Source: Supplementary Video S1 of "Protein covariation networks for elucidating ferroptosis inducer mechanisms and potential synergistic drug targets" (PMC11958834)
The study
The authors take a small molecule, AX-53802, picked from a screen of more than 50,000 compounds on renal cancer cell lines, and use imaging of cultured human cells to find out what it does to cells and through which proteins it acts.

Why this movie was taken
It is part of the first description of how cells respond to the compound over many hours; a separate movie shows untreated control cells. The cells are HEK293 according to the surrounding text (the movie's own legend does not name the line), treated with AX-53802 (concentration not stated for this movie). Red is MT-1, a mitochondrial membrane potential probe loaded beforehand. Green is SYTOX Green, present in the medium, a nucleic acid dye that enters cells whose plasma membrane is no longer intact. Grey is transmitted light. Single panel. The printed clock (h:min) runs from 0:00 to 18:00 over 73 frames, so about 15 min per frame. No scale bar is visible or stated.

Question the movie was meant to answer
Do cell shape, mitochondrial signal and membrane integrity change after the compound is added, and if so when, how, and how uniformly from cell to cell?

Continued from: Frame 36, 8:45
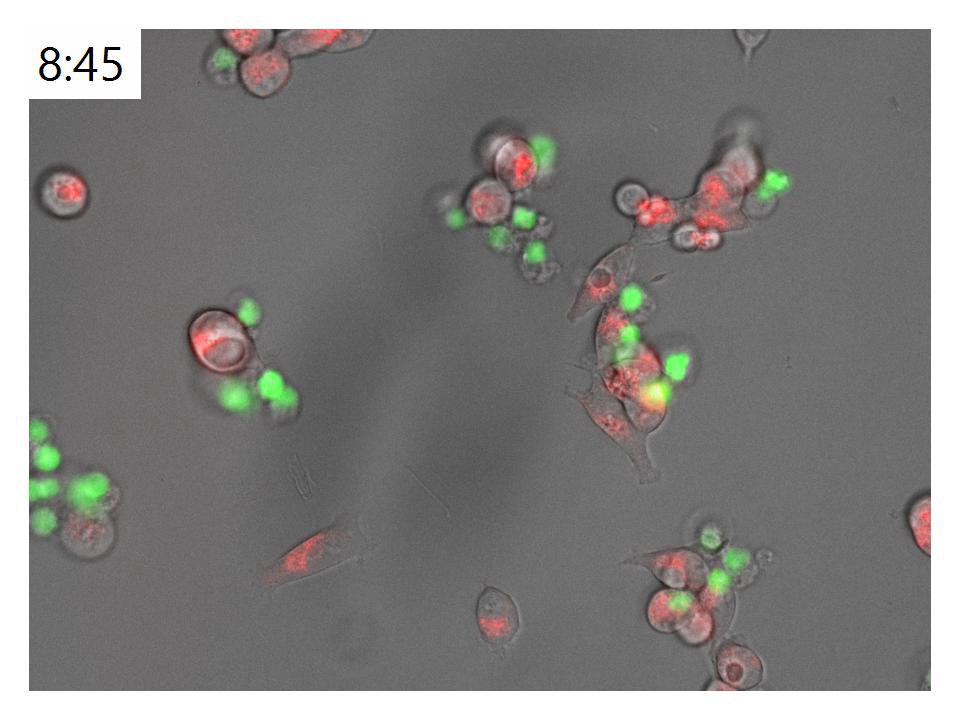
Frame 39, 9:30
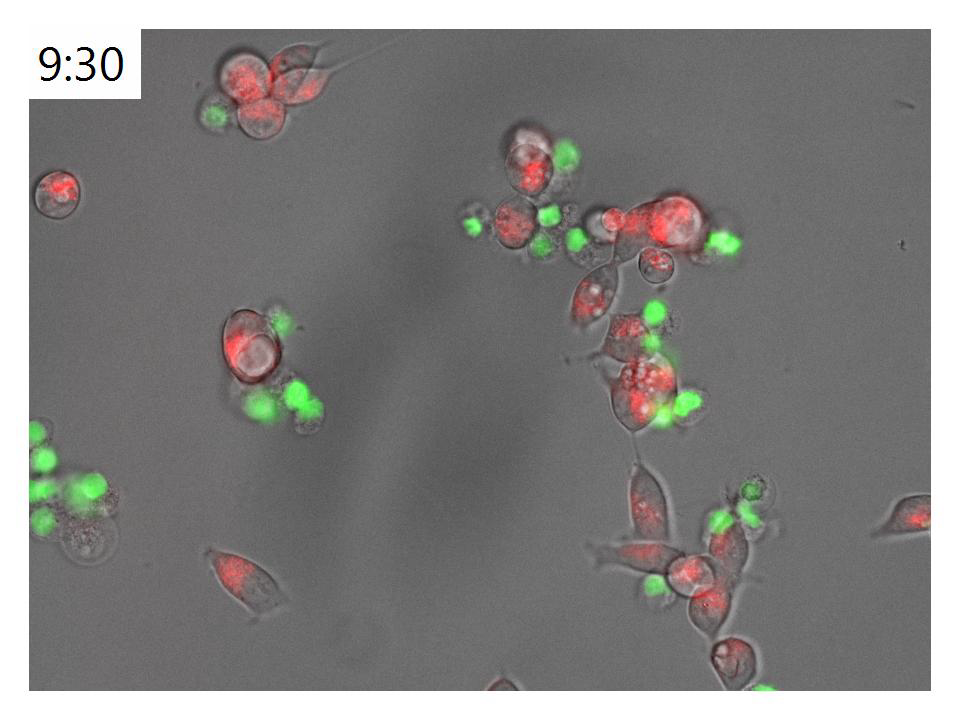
Death has resumed after the pause, again in a single cell that was already swollen and dim. In the lower-left cluster, it kept faint MT-1 at 9:15 inside a pale, widened outline, then became an MT-1-free ghost by 9:30 without evident SYTOX. This repeats the swelling-before-rupture sequence, with dye entry probably lagging.

Meanwhile, vacuolation and motility proceed together. The upper cell of the right-hand chain now shows several bright, sharply bounded compartments, and the foamy cell near the base shows many, though a focus change may exaggerate their appearance. Both retain MT-1, so vacuolation does not require loss of potential.

The cell beside the chain's base crawled toward the lower-right group, drawing its link into a fine thread, while that group unpacked from a compact cluster into elongated cells. The lone spread cell rounded, then tapered again, so adhesion is still being rebuilt. SYTOX bodies slid off MT-1-positive cells at the chain's base and in the lower group, supporting overlying remnants rather than leakage.

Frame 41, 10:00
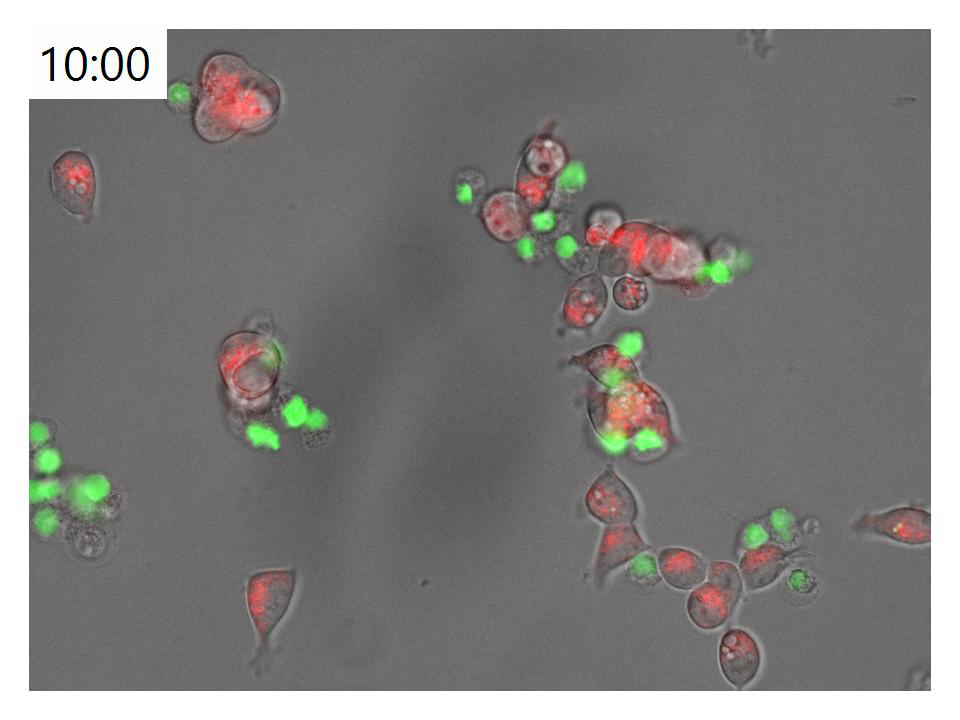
Cells go on contracting and re-polarising without a clear new rupture, but one may be starting to lose its barrier. In the foamy cell at the base of the right-hand chain, faint granular SYTOX has appeared over the vacuolated region since 9:45, while MT-1 persists. My overlying-remnant explanation may therefore not cover all SYTOX there: early leakage or engulfed stained debris is possible, although an out-of-focus remnant would look similar.

The fine thread below that cell lasted to 9:45 and was gone by 10:00, as the cell it had tethered shortened and rounded. The upper-left cluster withdrew its long process and compacted, and the lower-right group became rounder, consistent with contraction against weak anchorage. Yet the lone spread cell formed three corners, then kept a broad end and a tapered tail, and the isolated upper-left sphere became a teardrop. These changes require a working cytoskeleton.

Clear vacuoles persist in several cells, including the lowest cell of the lower-right group, still with MT-1. The lower-left ghost has shrunk without evident SYTOX.

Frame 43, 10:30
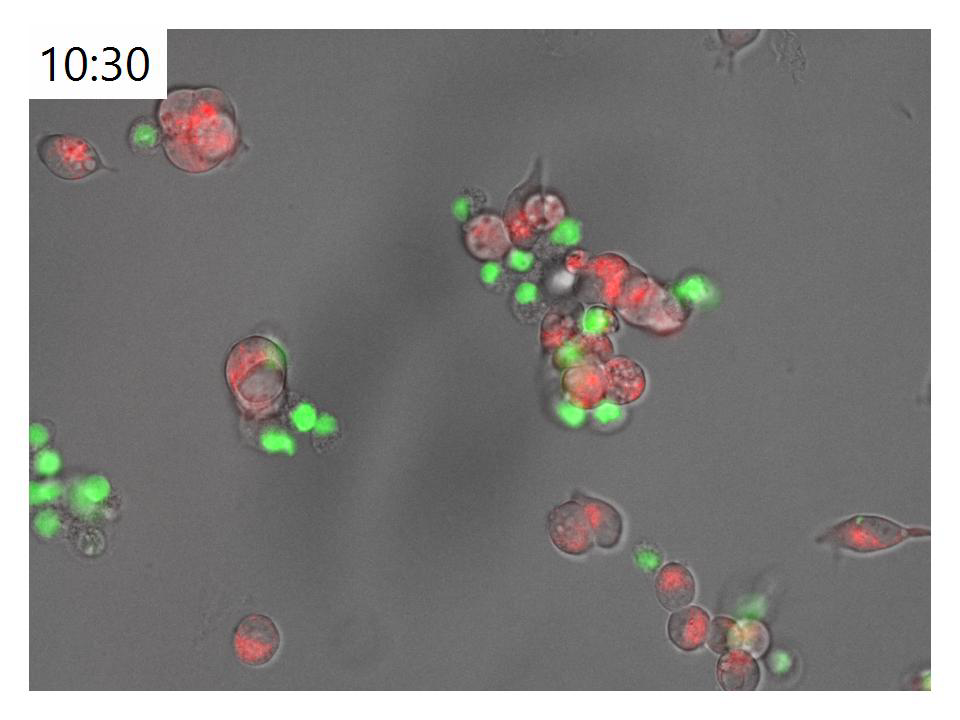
The survivors contract again, drawing their groups into compact balls without a clear new rupture. The cells at the base of the right-hand chain lose their tapered ends, round up and close the gap to the vacuolated cells above by 10:30, while the pair below becomes a blunt doublet. Contractile tension exceeding anchorage, with cell-cell contacts still holding, would explain this.

As the base unpacks, my single "foamy cell" proves to be probably two overlapping cells. The vacuolated one rounds up, keeps MT-1 and shows no clear SYTOX, whereas the hazy SYTOX lies over its smoother, also MT-1-positive neighbour, so any early leakage would belong there. The SYTOX body now over the small upper cell is probably a displaced remnant carried up with the group.

The lone spread cell became oval, then spherical, still with MT-1. By contrast, the upper-left teardrop grew a fine tail, the cell atop the chain extended a broad process, and the far-right spindle lengthened one, so motility persists alongside rounding.

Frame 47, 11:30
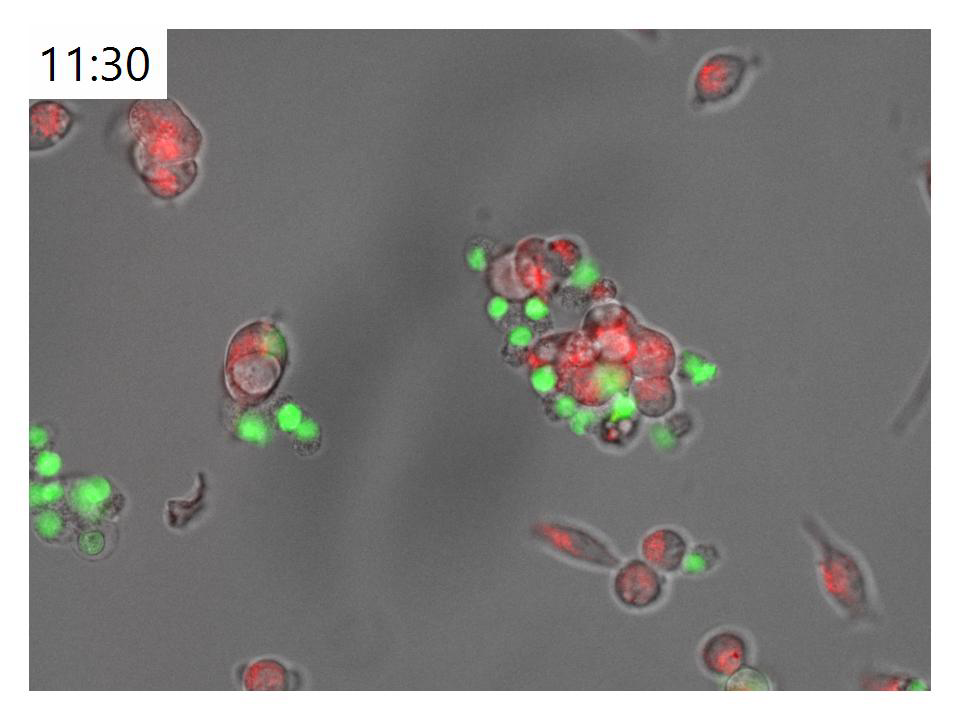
The survivors' cell-cell contacts now hold better than their grip on the dish: by 11:15 the upper chain and the vacuolated base have merged into one rounded aggregate. Contraction and mutual adhesion would pull them together this way. Most members keep MT-1; hazy SYTOX still overlies one, so leakage there remains unresolved. A small, dark, vacuolated body with punctate MT-1 sits at the aggregate's lower edge, perhaps a shrunken cell or fragment.

Elsewhere, cells still polarise. One cell of the doublet stretches into a spindle by 11:15, while a cell from the lower-right group separates, carries its SYTOX-positive remnant along and joins the pair. The pointed cell above the aggregate holds its process until 11:15, then retracts it.

No rupture is clear, although a cell leaving at the lower edge shows diffuse SYTOX and little MT-1, suggesting barrier loss. The lower-left ghost began to stain with SYTOX about an hour after its 9:30 collapse, by 10:45, and has brightened steadily since, further evidence that dye can lag rupture. The long-lived vacuolated cell still retains MT-1.

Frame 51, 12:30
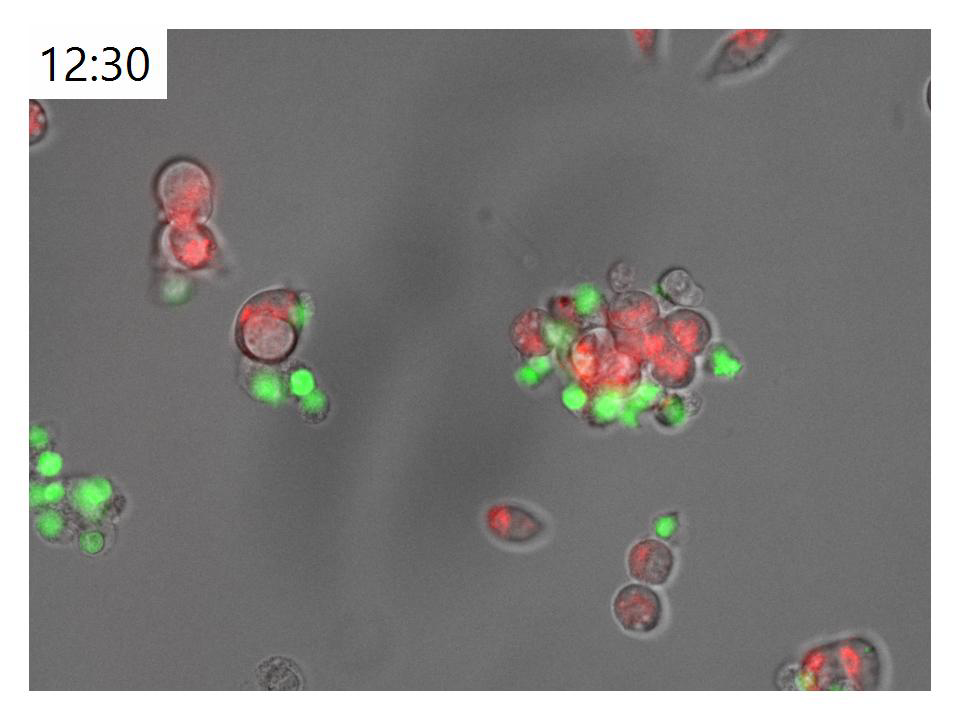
Swelling ends in rupture again: the rounded cell at the lower edge widens by 12:00 with diffuse MT-1, fades by 12:15, and is an MT-1-free granular ghost without evident SYTOX by 12:30. Water entry as ion control fails fits this; dilution and depolarisation cannot be separated. A hazy SYTOX body lies below the upper-left cluster by 12:30; a similar remnant was attached to this cluster until 11:15, so it is probably the same one coming back into view and not a new death.

The aggregate, already merged, now gathers in the small cluster above it. That cluster's cells form a pointed process by 12:00, then pull in by 12:30, leaving a fine, retraction-fibre-like strand. A pale, MT-1-free body at the aggregate's edge may be another ghost. The spindle leaves the doublet by 12:00 and shortens into a teardrop, while an upper-right cell elongates.

The long-lived cell sheds its overlying SYTOX remnant by 11:45 and keeps MT-1. Its compartment, more than twice as wide as at 3:30, now looks granular with faint MT-1 signal over it, so an engulfed cell is an alternative to my vacuole reading.

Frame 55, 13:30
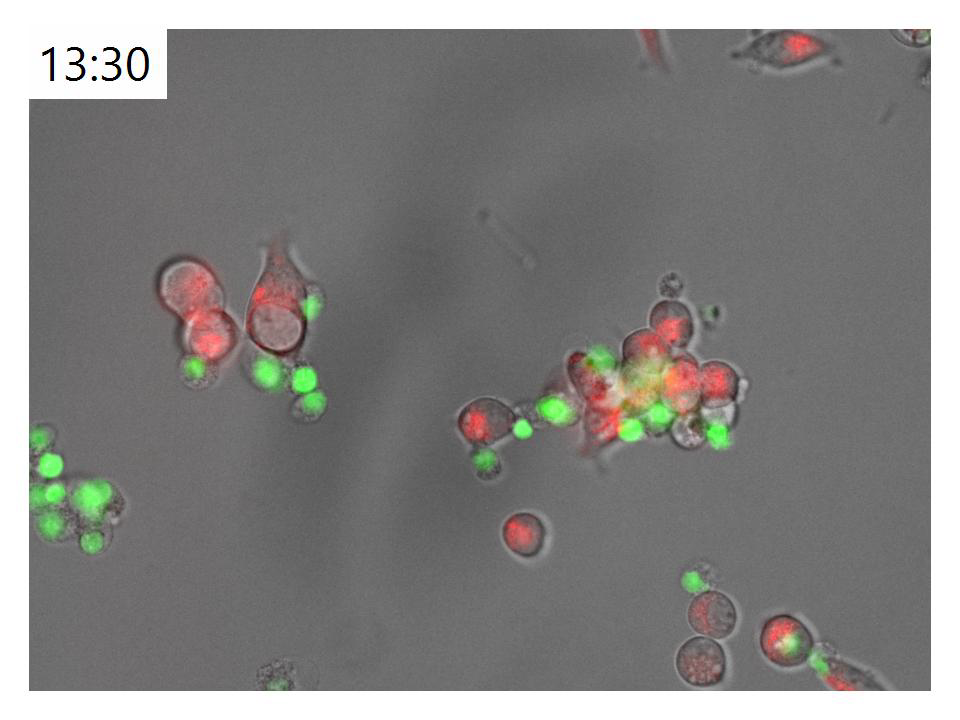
The survivors now pull the aggregate apart again, so its compaction was temporary and their contacts remain dynamic. By 13:00 one MT-1-positive cell has moved outward with its attached SYTOX remnants, while central cells extend pointed processes; the upper one retracts by 13:30. Shifting balance between protrusion, contraction and adhesion would explain this. The long-lived cell likewise touches the upper-left cluster, then separates and tapers, its compartment intact.

In the doublet, the upper cell's MT-1 becomes faint and diffuse by 13:00, then regains a structured patch by 13:30. Dimming therefore need not mean imminent rupture, although cell rotation or focus could contribute.

I see no clear rupture of an MT-1-positive cell. The pale body beside the aggregate was not yet the collapsed ghost I suggested: it became a smooth sphere, then crumpled by 13:15 without evident SYTOX, perhaps a sealed balloon or anucleate fragment. The lower-edge ghost now stains faintly, again showing dye lag. SYTOX overlying MT-1-positive cells still cannot distinguish remnants from leakage.

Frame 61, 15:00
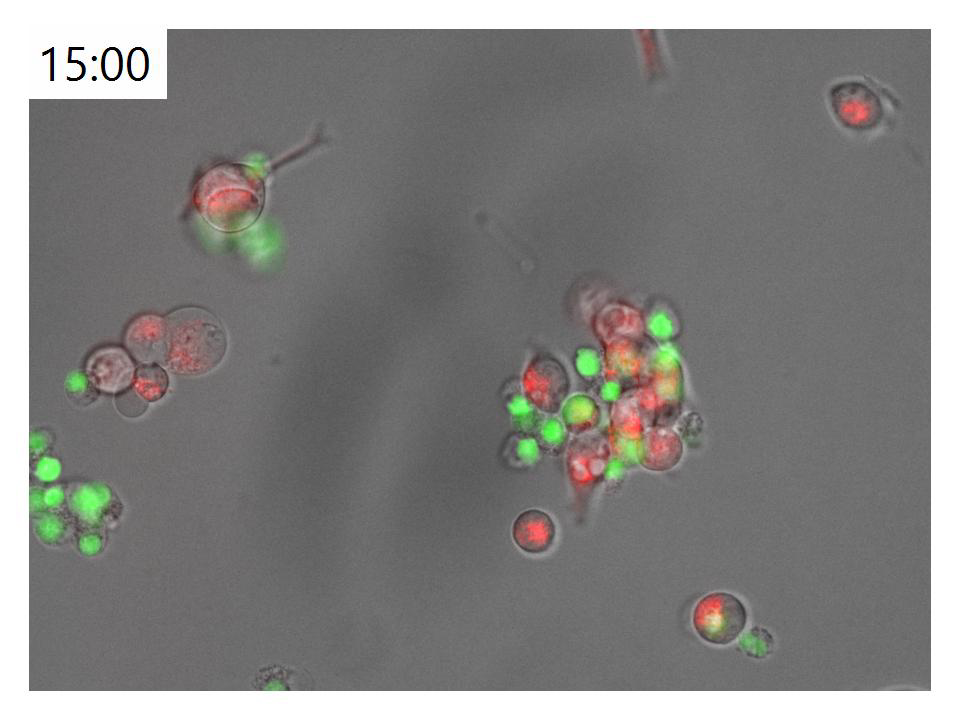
Swelling cells die again, and loss of anchorage probably precedes one rupture. The doublet leaves its site between 13:45 and 14:00, and what appears to be the same pair lies against the aggregate. The member without the SYTOX remnant is now an MT-1-free ghost. So long and fast a move suggests passive drift after detachment. The other member, still carrying its remnant, stays smooth but pale, loses almost all MT-1 by 14:45 and is hidden by 15:00. Its partial recovery at 13:30 therefore did not last.

In the upper-left cluster, which unpacks into at least four bodies by 15:00, one sphere swells steadily into a large, pale cell with scattered, punctate MT-1, and clear balloons form among its partners. These cells still exclude SYTOX, as expected if ion control fails before the barrier.

Other cells keep working: the long-lived cell crawls away behind a branched process, then rounds, its compartment intact. The aggregate draws in its outlying cell. Within it, a sphere showing SYTOX across much of its outline alongside MT-1 makes early leakage more plausible, though engulfed or overlying debris could look similar.

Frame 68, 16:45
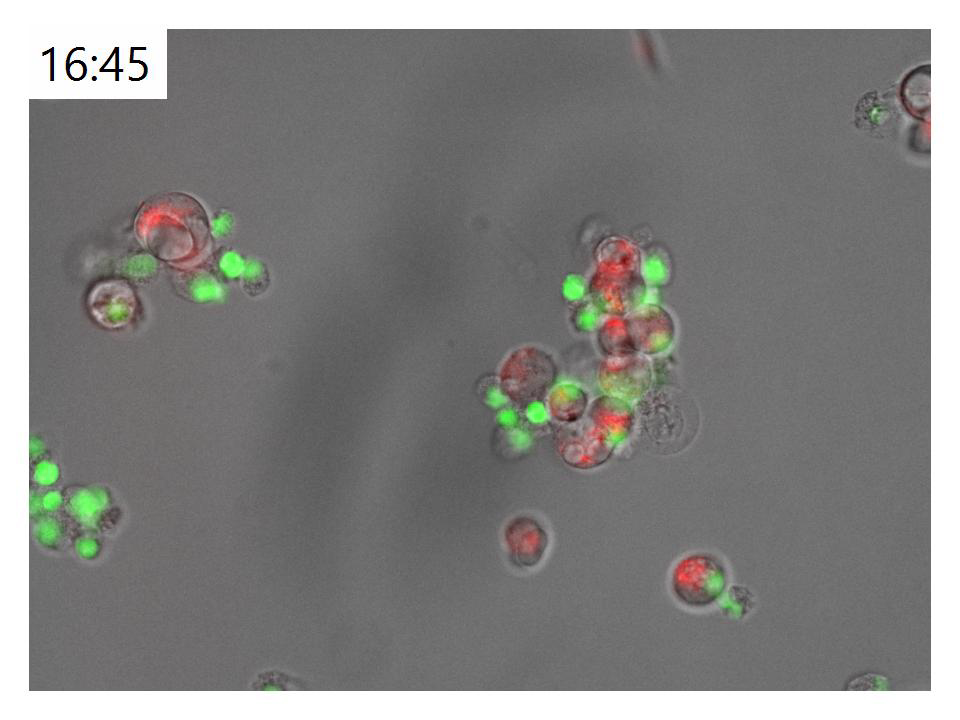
Swelling again ends in rupture. The large, pale cell in the upper-left cluster drifts with its partners against the long-lived cell; between 15:30 and 16:00 it and at least one partner become MT-1-free granular ghosts with only faint SYTOX. At the aggregate's edge, a sphere that was bright with MT-1 at 14:45 dims steadily from 15:15, has little left while still smooth at 16:15, swells into a granular balloon by 16:30 and is a pale ghost by 16:45, still without evident SYTOX. Here mitochondrial signal falls for about an hour before collapse, mostly before the swelling, so depolarisation is a better explanation than dilution.

Other cells may be nearing this state: the aggregate's leftmost cell rounds and widens as its MT-1 becomes diffuse. The isolated sphere below loses about 40% of its MT-1 signal after 15:30 and by 16:45 pushes out a lobe, so its surface is failing to hold its shape.

The long-lived cell withdraws its process and rounds by 16:45, keeping MT-1 around its enlarged compartment. The aggregate loosens into a chain as its lower vacuolated cell retracts its tail. SYTOX shifts off the MT-1-positive sphere in the aggregate and partly back, favouring an attached remnant over the leakage I suggested at 15:00.

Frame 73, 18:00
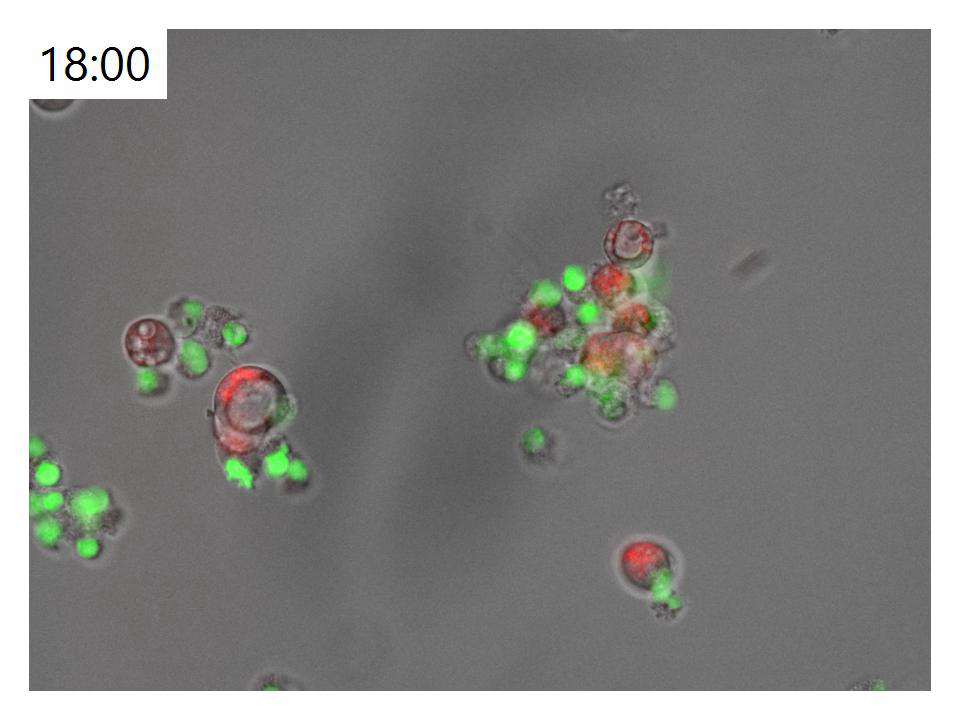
Dim cells are rupturing to the end, and dimming combined with modest swelling looks like a useful warning. The isolated sphere below the aggregate loses its lobe, and by 17:15 it is about a fifth wider than at 15:30 with under half its MT-1 signal. It turns granular with a trace of MT-1 by 17:30, and is SYTOX-positive without evident MT-1 by 17:45. Here the dye follows collapse within about 15 minutes. The aggregate's widened left cell, almost MT-1-free by 17:15, becomes a granular remnant by 17:30. Falling potential could starve the ion pumps, but a leaking membrane could also cause both changes.

The long-lived cell drifts or crawls away with its remnants, keeping MT-1 crowded around its large compartment. The aggregate's top cell develops a similar one, so vacuolation remains compatible with energised mitochondria. The upper-left vacuolated cell proves sealed as SYTOX shifts off it.

At 18:00 a rounded minority still holds MT-1 among remnants, so lysis is asynchronous and incomplete. Untreated control cells are still spread at 18:00, dimmer in MT-1 but without SYTOX, so rounding and lysis follow AX-53802 treatment, whereas part of the slow MT-1 fading does not.

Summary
Living cells spend ATP to pump ions, which keeps their volume steady, while polarised mitochondria hold MT-1 and an intact plasma membrane excludes SYTOX. At 0:00 these cells were spread, joined by processes, MT-1-positive and SYTOX-negative. Surfaces roughened by 0:15, as they did in untreated cells. Between 1:00 and 1:45 most cells contracted and rounded while still polarised and sealed, probably because cortical tension exceeded anchorage; control cells flattened instead. Barrier loss began at about 2:00. By 3:15 several cells had swollen or ballooned, then collapsed into pale, MT-1-free remnants, as expected if water enters when ion control fails. Deaths continued until about 6:15, paused until about 9:15, then resumed sporadically to 18:00. Survivors meanwhile crawled, re-spread, joined and separated, so cytoskeleton and adhesion kept working. Several became vacuolated from about 4:15 but kept MT-1. Many late deaths followed MT-1 dimming with swelling. By 18:00 a rounded minority still held MT-1 among SYTOX-stained remnants.

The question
Largely answered. All three features change, unevenly. Shape changes first: cells spread at 0:00 are mostly rounded by 1:45, with MT-1 retained and SYTOX excluded. Membrane failure starts at about 2:00, then recurs cell by cell. Some cells kept bright MT-1 until the last frame before rupture (the ballooned branch cell, 3:30); others lost about half or more of it first (an upper-left sphere, 3:15–5:45; an aggregate-edge sphere, 15:15–16:15; an isolated sphere, 15:30–17:15), so the order differs between cells. Overlying remnants confuse SYTOX. Untreated cells stayed spread and SYTOX-negative for 18 hours. Their MT-1-positive area fell by about a quarter, against four-fifths here, so slow fading is partly unrelated to treatment, and some cells left the field. Survivors at 18:00 show incomplete killing. The molecular target is not addressed.

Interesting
1. One cell at the left end of the cord carried a clear compartment from about 3:15 to 18:00 while keeping MT-1; it more than doubled in width by 12:00. It may be a giant vacuole or an engulfed cell, since its contents look granular by 12:30. In other cells, swollen vacuoles can derive from macropinosomes (PMC3118192), and entosis follows detachment and cadherin-mediated adhesion (PMC12524069). A companion movie hints at altered endosomal traffic: after an hour, cells retained about 84% of transferrin signal with compound and 67% without, one field each. I am confident the compartment persisted, but not of its identity. Mixed, differently labelled cells, membrane dye and LAMP1 would distinguish these.

2. SYTOX staining often trailed collapse, by about half an hour to over an hour (lower-left ghost, 9:30 to 10:30–10:45). Small initial lesions or poorly accessible nucleic acid could explain this. I am fairly sure of the lag, less of the cause. Faster imaging with a preloaded nuclear label and dyes of different sizes would test it.

3. Ballooning lysis was staggered, with a pause and survivors. This looks more like necrosis than classical apoptosis. The movie's legend calls it ferroptosis induction, which no marker here reports. It fits: in other cells, ferroptosis brought rounding, a swelling bleb, then rupture; ferrostatin-1 blocked rounding and rupture, and osmoprotectants delayed death (PMC8167089). Survivors may differ in cell state, or the compound may be depleted. Ferrostatin-1, caspase and RIPK1 inhibitors, lipid-peroxidation imaging and re-dosing would test this.

